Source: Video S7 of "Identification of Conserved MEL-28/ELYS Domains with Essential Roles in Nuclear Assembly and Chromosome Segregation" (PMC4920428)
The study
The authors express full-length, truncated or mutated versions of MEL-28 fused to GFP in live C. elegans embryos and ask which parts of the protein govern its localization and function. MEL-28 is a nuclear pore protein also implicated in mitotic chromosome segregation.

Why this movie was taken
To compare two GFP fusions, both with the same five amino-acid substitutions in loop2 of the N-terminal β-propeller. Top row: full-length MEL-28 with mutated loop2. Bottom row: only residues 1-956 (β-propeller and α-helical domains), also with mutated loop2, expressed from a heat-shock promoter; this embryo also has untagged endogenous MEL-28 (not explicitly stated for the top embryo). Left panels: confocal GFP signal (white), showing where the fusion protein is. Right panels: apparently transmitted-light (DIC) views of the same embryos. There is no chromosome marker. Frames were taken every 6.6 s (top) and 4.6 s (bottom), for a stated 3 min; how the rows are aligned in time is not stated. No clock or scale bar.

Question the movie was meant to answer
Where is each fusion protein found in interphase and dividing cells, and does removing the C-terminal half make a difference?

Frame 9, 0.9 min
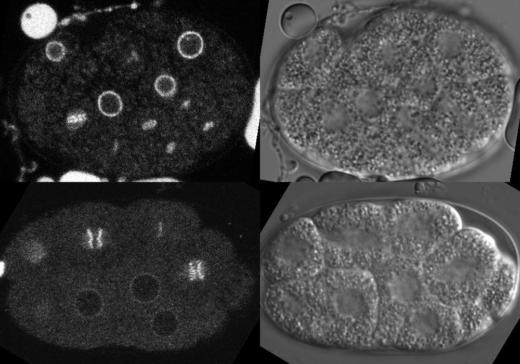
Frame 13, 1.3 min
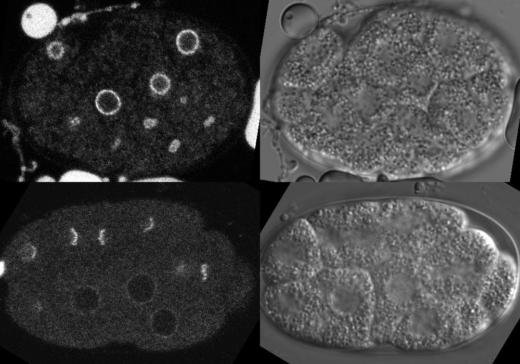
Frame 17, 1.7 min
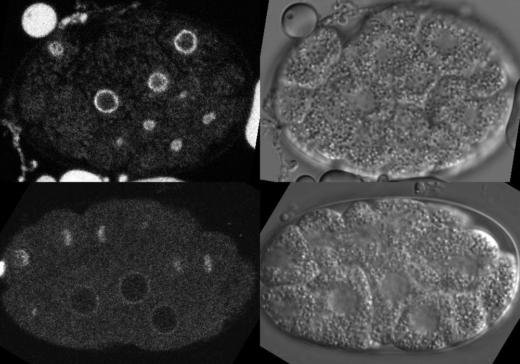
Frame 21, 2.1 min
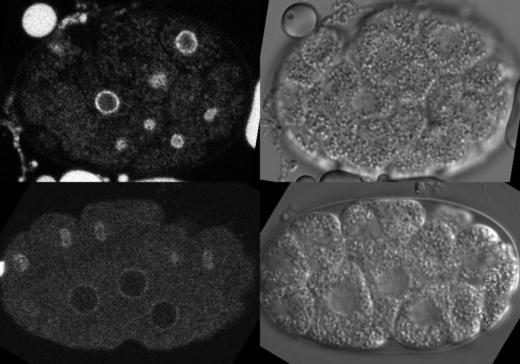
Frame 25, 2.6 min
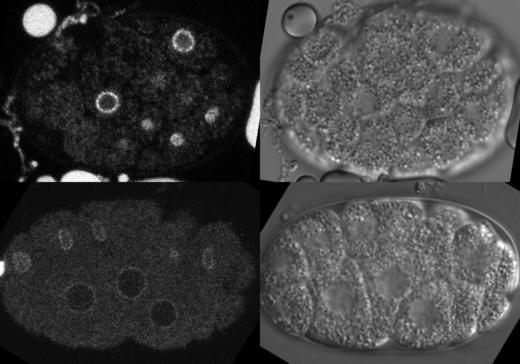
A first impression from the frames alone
Fragment clears from daughter chromatin much sooner than full-length protein once the two frame intervals are used. The displayed time labels follow roughly the top-row interval, but the bottom row was taken every 4.6 s. If each displayed frame is one acquisition, fragment sisters separate at frame 9 and have darker centres by frames 21 to 25, about 55 to 75 s later. The early full-length sisters were already in anaphase at frame 1. They still have filled, mottled interiors at frame 29, about 185 s later at 6.6 s per frame. The summary reports the interior difference and the greater age of the full-length nuclei, but using the real intervals makes the gap at least twofold. One inference is that the C-terminal half holds MEL-28 on decondensing chromatin. Other explanations are higher expression, different cell lineages, or slower nuclear assembly with the mutated full-length protein.

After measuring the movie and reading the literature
Fragment leaves young nuclei; twofold timing not shown
In one worm embryo the shortened nuclear pore protein became a faint rim around three of four young nuclei, while in another the full-length protein still filled five of five, but uncertain timing, different cells and known poor nuclear import mean faster release from chromatin is not shown.

What is missing comes first: there are no time stamps, histone marker, import reporter or named cells, and only one embryo per construct. The cause and the timing ratio therefore cannot be settled.

After chromosomes separate, MEL-28 moves from kinetochores to the rim of each new nucleus. At the last frame the full-length fusion still fills 5 of 5 tracked daughters (interior 63-73% of rim excess, 4.3-5.7 times cytoplasm). The fragment shows a rim and dark interior in 3 of 4 (8-44%, 1.05-1.17 times cytoplasm); the fourth, dim and perhaps out of plane, shows none. Nuclear sizes are similar and interphase rims do not bleach. This contrast is real in these two embryos.

The claimed timing is weaker. The top row loses focus in frames 8-25 and recovers at 26-27, so only its last four frames count. The bottom row advances unevenly. DIC decorrelates at nine transitions, and sister chromosomes take oversized steps at three of four tested in one cell and two of two in another. If each jump hides an acquisition, the fragment's time to a rim becomes about 78-101 s rather than 55-75 s. This is an inference: one large jump had no oversized step, overall correlation is modest (0.45), and regular resampling was not detected. The fragment's rim at frame 25 is also less clear with the second method.

The control counts against a general rule. Wild-type full-length MEL-28 in S3 has hollowed in 2 of 2 P1 daughters by 168 s (0.36-0.45), so long filling is not fixed for full-length MEL-28. Cell type, age, the loop2 mutation or the clock could all contribute.

The paper already reports the nearest result: nucleoplasm/cytoplasm 3.97 for full-length mutant and 0.77 for the fragment, attributed to impaired import without the C-terminal half, and rim/kinetochore 0.94 against 0.14. It maps import and chromatin-binding regions there. Poor import explains a dark fragment interior, but not fully: wild-type full-length is imported yet hollows, and worm AB nuclei begin import only after the envelope forms, about 100 s after anaphase. Chromatin retention remains untested.

Verdict: the interior difference is confirmed for these nuclei; "at least twofold sooner" is not established; retention by the C-terminal half cannot be judged. What remains new is an early-nucleus view of a published localization defect, of low interest.

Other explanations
R1. C-terminal half holds MEL-28 on decondensing chromatin (about 20% as main cause). For: residues 1239-1601 bind mitotic chromatin; without AT hooks in mel-28 mutants the nucleoplasmic ratio is 0.76 vs about 5.6. Against: 2 of 2 wild-type full-length daughters hollow by 168 s; DNA not imaged.
R2. Clock, lineage or age differences create most of the timing gap (about 15% as main cause, and very likely contribute). For: uneven bottom row; initial sister separation up to 9.5 px per top frame and 2.5-7.3 px per bottom frame vs 2-2.6 px per 3 s in S3, so cells or intervals differ; S5's 692 frames x 4.6 s is 53 min vs a stated 34 min. Against: larger steps per top frame agree with the longer stated top interval.
R3. Loop2-mutant full-length slows nuclear assembly. For: the wild-type S3 control is faster. Against: the paper reports normal localization when endogenous MEL-28 is present. The top embryo's genotype is not stated; not excluded.
R4. Expression or heat shock. S2 Fig does not include 1-956_l2m, so expression cannot be matched.

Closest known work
PMC4920428 (opened, nearest): same constructs; same interior/cytoplasm difference in interphase; mapped NLS and chromatin-binding regions. Left as new: only a description, in one embryo each, that the difference is already visible in young nuclei.
PMC9296133 (opened by passages): timing of envelope formation (about 100 s after anaphase onset) and import in worm AB daughters; concerns Ndc1, not MEL-28 fragments.
Abstract only, not opened: PMC6499780 (ELYS C-terminal region binds nucleosomes), PMC7764596 (review: Elys binds decondensing chromatin), PMC11217421 (Drosophila Elys chromatin sites).

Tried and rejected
Regular thinning of the bottom row to 6.6 s: not detected (no alternation in frames 1-10). Small-nucleus blur as full cause: unlikely, radii similar. Photobleaching: rejected. Threshold segmentation of fragment nuclei after frame 25: unreliable (I/R about 1 in several), replaced by ellipse fit, which is itself noisy at frames 23-26 (M1b 0.93, 0.62, 0.85). S4 as a loop2-mutant control: maximum projections, 15 s. S6 as a stage-matched control: filled, crowded nuclei, not quantified.

